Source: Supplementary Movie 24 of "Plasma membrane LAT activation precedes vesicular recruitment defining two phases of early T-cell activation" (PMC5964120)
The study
The authors drop Jurkat cells (a human T-cell line) onto coverslips coated with an antibody that stimulates the T-cell receptor. They film signalling microclusters, small protein assemblies at the contact surface, together with intracellular vesicles marked by VAMP7.

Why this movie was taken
It is a drug test within the work on vesicles at the contact surface. The cell was treated with nocodazole, which depolymerises microtubules, at a dose chosen not to block receptor activation. Imaging is TIRF-SIM, which shows only a thin layer next to the coverslip; related movies began about 5 min after stimulation. The text available does not give this movie's colours. From the related three-colour experiment, red is probably Halo-VAMP7 (vesicles), green probably Grb2-apple (active microclusters) and blue probably EMTB-GFP (a microtubule marker). Single panel, with part of a second cell at lower right. The printed clock runs from 00:00:00 to 00:01:27, read as h:min:s, over 100 frames (about 0.9 s apart). Scale bar 2 µm.

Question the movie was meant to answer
How do VAMP7 vesicles near the contact surface behave over time in a cell treated with nocodazole?

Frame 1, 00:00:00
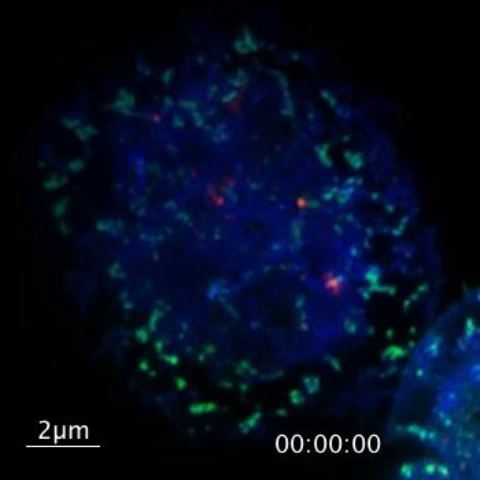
This Jurkat cell has spread on antibody that engages its T-cell receptors. Normally, triggered receptors activate ZAP-70, which phosphorylates the adaptor LAT; LAT then recruits Grb2, building microclusters that relay the signal. In other work, VAMP7, a vesicle SNARE, helps deliver an intracellular LAT pool to the contact surface (PMC7609836), and vesicles move between microclusters on microtubules (PMC7870797). Nocodazole removes those tracks, so the experiment asks whether VAMP7 vesicles can still arrive, travel and stay near active microclusters.

The cell is already signalling: Grb2 (channel identities are inferred from the related experiment) sits in dozens of puncta and short, irregular assemblies, the largest mostly toward the cell margin with smaller ones inside, so receptor activation has survived the drug. The EMTB signal is a diffuse haze over the cell body with no radial filament array, as expected if most of the probe has lost its polymer, though TIRF would also miss deeper microtubules. One hooked EMTB streak about 1 µm long remains on the side away from the neighbour, possibly a microtubule remnant or a membrane fold. VAMP7 vesicles are few at the contact: a compact group on the side facing the neighbouring cell, a single bright punctum beside a Grb2 cluster, a looser central group, a diffuse cloud beside an elongated Grb2 assembly near the margin, and fainter spots. Such sparseness could reflect failed delivery, but one frame cannot show whether these vesicles are moving or stalled.

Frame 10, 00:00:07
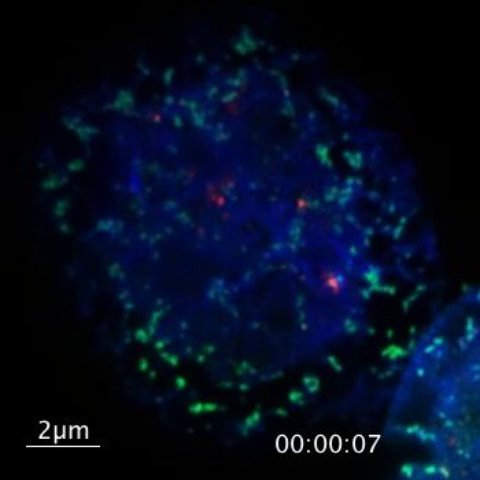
The VAMP7 vesicles are held nearly in place. Over these seven seconds the compact group facing the neighbouring cell, the central group, the single punctum beside the Grb2 cluster and the spot near the opposite margin each stay within roughly 0.1 µm of where they began. In other cells, motors on microtubules carry vesicles at around 1 µm/s, enough to cross several micrometres in this time, so the lack of travel fits vesicles that have lost their tracks. Free diffusion would probably have scattered them further, so they may be caged by cortical actin or tethered at the membrane; docked vesicles could also sit this still without the drug. The single punctum has dimmed without shifting, perhaps by moving slightly deeper or by bleaching; no fusion is evident.

The one EMTB streak is not frozen: its hook opens out, becomes indistinct and then resolves into a straight, brighter rod about 1 µm long at almost the same place. A flexible microtubule remnant bending in and out of the thin TIRF layer could do this, and so could a shifting membrane fold. The Grb2 microclusters also persist in place, including a ring-like one near the margin, so the signalling assemblies appear stable while vesicle traffic is stalled.

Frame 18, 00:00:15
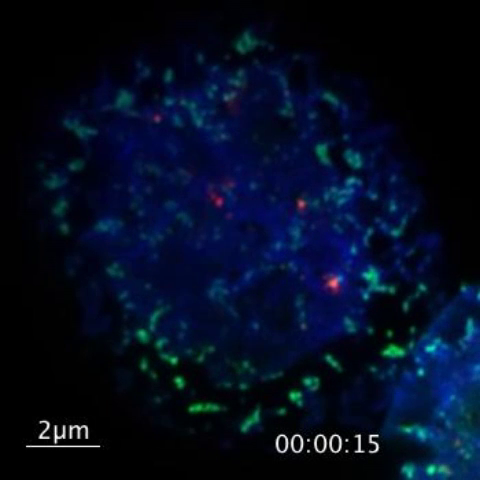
The major VAMP7 sites remain immobilised, now for about 15 seconds. The compact group facing the neighbouring cell, the central group, the single punctum beside the Grb2 cluster and the outlying spot keep their positions; none sets off on a directed run or visibly fuses. A pause between motor-driven steps would probably have ended for at least one of them, so lasting confinement by cortical actin or by tethers becomes more likely. Two smaller changes show that confinement is not absolute. Near the margin, VAMP7 signal on the elongated Grb2 assembly beside the diffuse cloud roughly doubles, so vesicle material is gathering there or settling closer to the glass. A faint VAMP7 spot below the central group shifts about 0.15 µm within two seconds and then dims.

The EMTB rod on the side of the cell body away from the neighbour changes most. Within about four seconds it shortens to about 0.5 µm, shifts at least that far, curls and fades. It may have been a microtubule remnant that was mobile and left the thin TIRF layer or depolymerised, though a membrane fold lifting off is also possible. No VAMP7 vesicle sat on it, so its loss does not affect the vesicles.

The major Grb2 clusters stay put while the diffuse EMTB haze at the thin margin shifts, suggesting that the cell edge still moves around anchored signalling sites.

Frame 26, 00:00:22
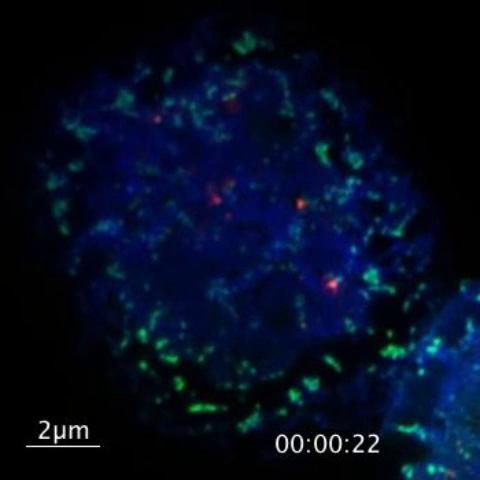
The VAMP7 vesicles are still immobilised after 22 seconds: the compact group facing the neighbour, the central group and the outlying spots all stay within about 0.1 µm, with no directed run or clear fusion. The single punctum beside the Grb2 cluster has regained some brightness where it sits. Its earlier dimming was therefore probably a small change in depth or fluctuating signal rather than bleaching. A tethered vesicle could bob like this within the thin TIRF layer.

The cells' edges are not frozen. In the neighbour, the EMTB haze thins behind its border, leaving a dimmer strip while its Grb2 clusters stay put. Its cytoplasm has probably drawn back or its membrane has lifted there. The treated cell's thin margin also keeps reshaping, and one elongated Grb2 assembly at the margin becomes more fragmented without travelling. Actin-driven edge movement would explain this, though actin is unlabelled. If so, the vesicles' stillness reflects a specific loss of transport or local tethering, not a general arrest of the cell.

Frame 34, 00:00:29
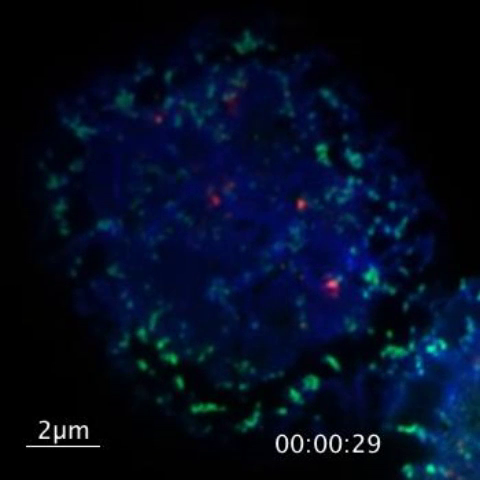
The main VAMP7 sites stay trapped, now for nearly half a minute. The single punctum, the central group and the outlying spot barely move. The compact group facing the neighbour loosens slightly, its dimmer part spreading by about 0.1-0.2 µm while its bright core stays put. Vesicles jostling within an actin cage or on a flexible tether would do this; a fusion should instead produce a brief spreading flash and then loss of the spot, which is not seen. VAMP7 on the marginal Grb2 assembly brightens further and is now about three times its starting level there, with no vesicle seen approaching from the side. Slow vertical approach or gathering from the adjoining cloud is therefore likelier than a run.

EMTB haze brightens between the compact group and the nearest Grb2 cluster, as cytoplasm settling closer to the glass or an emerging remnant would. On the side away from the neighbour a faint, straight EMTB streak about 1 µm long appears near the site of the earlier rod, so some polymer may survive the drug.

The neighbour's once-straight border becomes ragged and the dim strip behind it deepens, supporting local retraction or lifting. Small Grb2 puncta beside that border become clearer and form a short row, either through new receptor engagement or because membrane is pressed closer. No VAMP7 vesicle visibly arrives there, so this local change occurs without detectable delivery.

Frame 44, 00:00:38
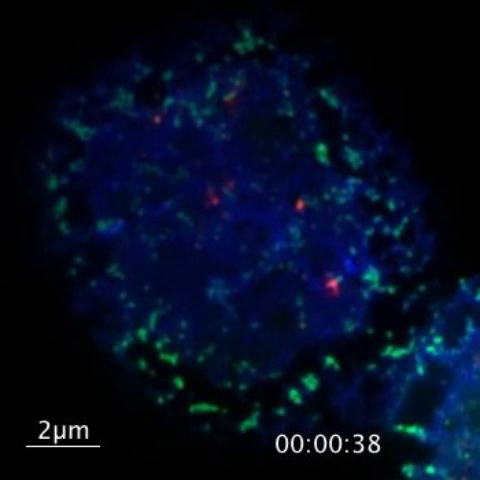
The VAMP7 vesicles are still confined after 38 seconds, and what motion they have is slow and local. The compact group facing the neighbour briefly tightens and spreads again around the same bright core, as expected for vesicles shifting within a cage or on flexible tethers. The single punctum moves less than 0.1 µm. The brightest member of the central group dims and creeps; it has drifted about 0.15 µm from where it lay at seven seconds, far too slowly for a motor run. A faint VAMP7 spot becomes steady about 0.4 µm from where one dimmed earlier. It could be the same vesicle relocated at well under 0.1 µm/s, or another rising into view.

Beside the compact group the EMTB haze condenses into a short, sharp patch, which fits a microtubule remnant better than cytoplasm alone, while the faint streak on the opposite side shrinks to a spot. Neither carries a visible vesicle.

Grb2 assemblies stay anchored but can reorganise internally: the ring-like microcluster near the margin loses its clear centre within a few seconds and becomes a lumpy patch. Signalling proteins may be exchanging or rearranging there, without visible VAMP7 delivery.

In the neighbour, the dim strip deepens into a sharply bounded pocket with EMTB signal on both sides. Because the outer rim remains, local lifting of the membrane, or exclusion of cytoplasm by something beneath it, now fits better than simple edge retraction.

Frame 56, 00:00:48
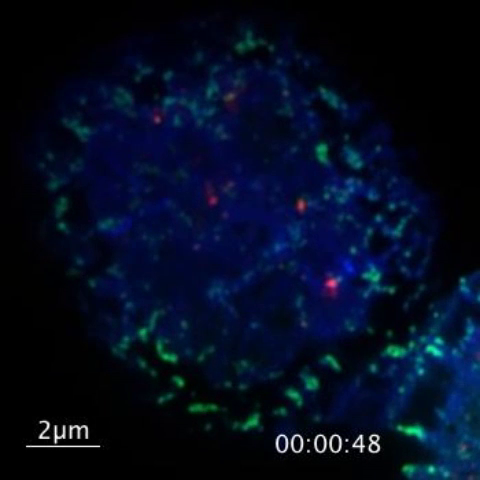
The VAMP7 vesicles are still trapped after 48 seconds. The single punctum and the core of the compact group facing the neighbour shift by less than about 0.1 µm. The group's dimmer part, on the side away from the EMTB patch, fluctuates and ends slightly brighter, so the group is elongating rather than losing vesicles. The central group keeps creeping at a few nanometres per second. No vesicle leaves on a run, and no fusion flash appears. On the marginal Grb2 assembly VAMP7 signal is still slowly rising, now nearly four times its starting level, although the Grb2 there does not grow. Vesicles held at a signalling site would look like this, but VAMP7 lying just above it could too.

The thin cell edges remain active. In the neighbour, EMTB haze spreads into the ragged notch above the pocket and straightens the border, so cytoplasm has probably advanced or flattened onto the glass there; the earlier raggedness was therefore temporary. The pocket itself persists, and the elongated Grb2 assembly at its corner breaks into a short row of puncta. In the treated cell's marginal lobe, faint curved EMTB bands appear. They follow the lobe's outline, so membrane folds are likelier than regrowing microtubules, and no VAMP7 vesicle uses them. Marginal Grb2 clusters change shape slightly but stay anchored.

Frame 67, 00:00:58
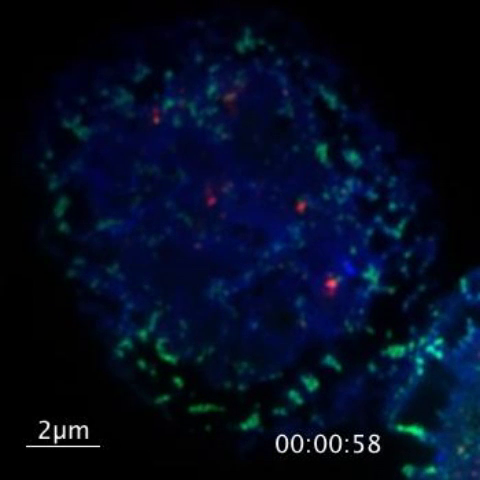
The VAMP7 vesicles stay confined for nearly a minute. The compact group facing the neighbour and the single punctum beside the Grb2 cluster hold their positions. At the outlying site near the opposite margin a second, dimmer VAMP7 spot becomes visible about 0.2 µm from the first, which neither moves nor loses brightness. A second vesicle settling into the TIRF layer or coming to rest beside it explains this better than one site splitting. VAMP7 on the marginal Grb2 assembly also reaches about four times its starting level. Material can thus still gather at fixed sites, although no vesicle is seen travelling to them. A short EMTB patch persists beside the compact group, possibly a microtubule remnant rather than settled cytoplasm, but no vesicle moves along it.

The neighbour's contact keeps remodelling. Its pocket darkens and widens, and the outer border narrows to a thin rim studded with small Grb2 puncta, which stand out within about five seconds and then partly merge into a line. The membrane has probably lifted further over the pocket while the rim stays attached through anchored receptor clusters; new cluster assembly along the rim is also possible. No VAMP7 arrives there.

In the treated cell's marginal lobe, the curved EMTB bands have faded, which supports transient membrane folds over regrowing microtubules.

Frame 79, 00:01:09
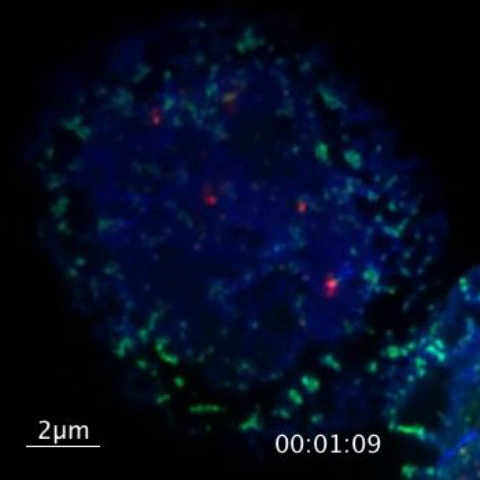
The VAMP7 vesicles remain confined after 69 seconds: the compact group facing the neighbour, the single punctum and the outlying pair keep their positions, and none runs or visibly fuses. The single punctum dims by about a fifth in place. In the central group the fainter member blurs into haze while the bright one, now about 0.25 µm from its early position, almost stops creeping. Small changes in depth would explain both. The short EMTB patch beside the compact group loses its sharp core and fades into a diffuse smear, as a depolymerising remnant or cytoplasm moving out of the TIRF layer would. The vesicles beside it do not respond, so it was probably not carrying or holding them.

In the neighbour, a short EMTB spot comes into view inside the cell body and within about six seconds becomes a thin streak about 1 µm long. It is straighter than the earlier marginal bands, so it could be a surviving microtubule entering the TIRF layer; a fold is still possible. Depolymerisation may therefore be incomplete, at least in that cell.

The elongated Grb2 assembly where the two cells meet separates into adjoining puncta without travelling, and one flank of the treated cell's marginal lobe pushes outward by about 0.7 µm. Signalling sites and edges thus keep remodelling while vesicles stay put.

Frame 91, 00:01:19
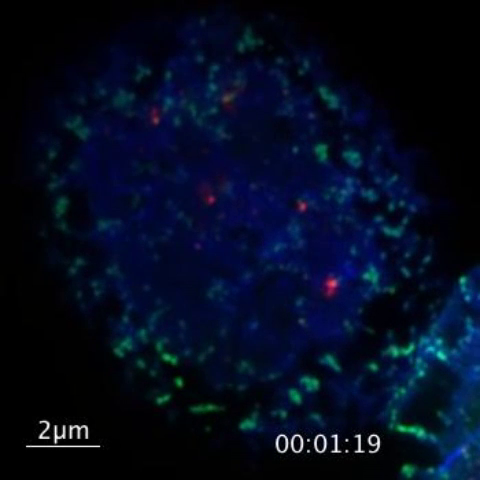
The VAMP7 vesicles remain confined after 79 seconds, and their only motion is local. The compact group facing the neighbour, the single punctum and the outlying pair keep their positions. In the central group the blurred fainter member returns as a rounder, diffuse blob close to its old place, while the bright member barely moves. A vesicle or small cluster shifting in depth while tethered would do this; no new vesicle arrives. VAMP7 on the marginal Grb2 assembly stays high but no longer rises, so whatever gathered there is being held.

The neighbour's EMTB streak persists and becomes stronger and gently curved. Lasting this long makes a surviving microtubule likelier than a passing fold, so drug action may be incomplete there; no VAMP7 vesicle travels on it.

The treated cell's marginal lobe loses its outer EMTB haze, reversing its recent advance, while most Grb2 puncta behind it hold their places. Where the cells meet, the fragmented Grb2 assembly rejoins into a short curved band, and puncta again line the neighbour's rim beside the pocket. Receptor clusters thus reshape around anchored sites, without visible vesicle delivery.

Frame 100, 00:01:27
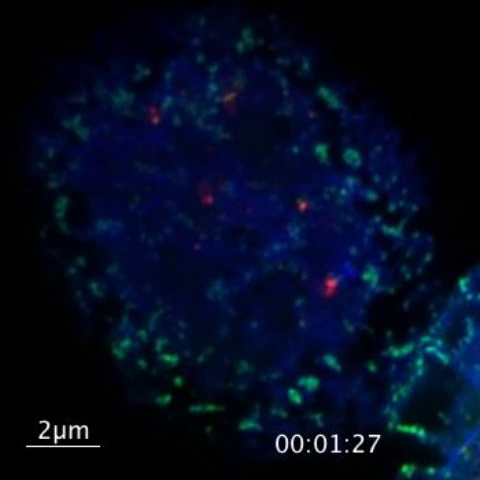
The VAMP7 vesicles are still confined as the movie ends, so over 87 seconds none has made a visible directed run. The compact group facing the neighbour, the single punctum and the outlying pair hold their places, while the central group dims and its bright member creeps a little further, to about 0.3 µm from its early position. VAMP7 remains concentrated on the marginal Grb2 assembly, at about four times its starting level. This supports loss of microtubule transport plus caging or tethering, although without an untreated cell here the drug's share cannot be measured.

The EMTB patch beside the compact group partly regains a compact core at the same site. Its earlier fading was therefore probably movement within the TIRF layer rather than complete depolymerisation. The neighbour's streak thins and straightens but persists, as a surviving microtubule could.

Grb2 clusters keep reorganising in place: the formerly ring-like one near the margin spreads sideways into a longer arc, and puncta where the cells meet align into short bands. EMTB haze brightens again inside the treated cell's marginal lobe without a clear outward gain of its edge, so cytoplasm is probably settling closer to the glass there. The neighbour's pocket is now at its darkest and widest. Signalling assemblies and edges thus remain dynamic while vesicles stay local.

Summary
In this Jurkat cell, antibody-engaged T-cell receptors keep Grb2 microclusters assembled at the contact surface while nocodazole disrupts the microtubules that normally carry vesicles. Channel identities are inferred. From 00:00:00, EMTB shows no radial array, only a short mobile streak that fades by 00:00:15, and VAMP7 vesicles are few. Through 00:01:27 the compact VAMP7 group facing the neighbour, the single punctum and the outlying spot stay within about 0.1 µm. The central group creeps about 0.3 µm overall, but at only a few nanometres per second, far slower than motor-driven runs. The vesicles are probably caged by cortical actin or tethered. Their signal is not constant: VAMP7 on one marginal Grb2 assembly rises about fourfold between 00:00:07 and 00:00:58, and a second spot joins the outlying one by 00:00:58.

The rest of the contact stays active. Grb2 clusters fragment, rejoin and change shape near fixed sites, and the thin margin repeatedly advances and withdraws. The neighbour develops a dark pocket behind its rim, distinct by 00:00:38 and wider by 00:01:09. An EMTB streak appears there from about 00:01:03, so depolymerisation may be incomplete.

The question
VAMP7 vesicles near the contact surface persist and barely move: they jostle, dim, brighten or creep locally, with no visible directed run, sideways arrival or fusion. At most, one faint spot relocates about 0.4 µm in the first 40 seconds. Comparing 00:00:00, 00:00:22, 00:00:38, 00:01:09 and 00:01:27 shows the same few groups in nearly the same places, while Grb2 clusters persist. In an untreated cell from the same study, labelled for ZAP-70 and VAMP7 (Supplementary Movie 16), the bright vesicles rearrange much more: after 40 s the VAMP7 pattern correlates with itself at about 0.6, against 0.9 here. The movie answers the question clearly for the vesicles visible in this cell, but only partly for nocodazole's effect, since that comparison is between single cells with different labels. It also starts after stimulation, and docked vesicles can be still without the drug. TIRF misses deeper vesicles, and new images come only about every 1.4 s, so a quick fusion could be missed.

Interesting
First, an EMTB patch brightens beside the compact VAMP7 group from about 00:00:29, is compact by 00:00:33, and lasts to the end with varying sharpness. It could be a drug-resistant microtubule remnant near the centrosome, with vesicles gathered around it, or merely cytoplasm close to the glass. Confidence is low; label centrosomes and stable tubulin.

Second, VAMP7 gathers on one elongated Grb2 assembly near the margin, beside a diffuse VAMP7 cloud. It doubles there by 00:00:15 and plateaus from about 00:00:58, while the other Grb2 assemblies of the treated cell show no comparable gain. In untreated cells vesicles slow and stay longer at microclusters (PMC7870797), so capture at a signalling site may still work without long-range transport. Chance overlap, as the cloud settles toward the glass, is equally possible. The rise is clear; its cause is not. Measure overlap against randomised positions, and test whether blocking Grb2 recruitment frees the vesicles.

Third, the neighbour's strip brightens until about 00:00:19, then darkens to about a third while Grb2 puncta line its rim. Membrane may lift while receptors hold the edge, helped by contractility: nocodazole raises RhoA activity in other T cells (PMC2808253). The pocket is clear; the mechanism is a guess. Add a membrane dye and a ROCK inhibitor.

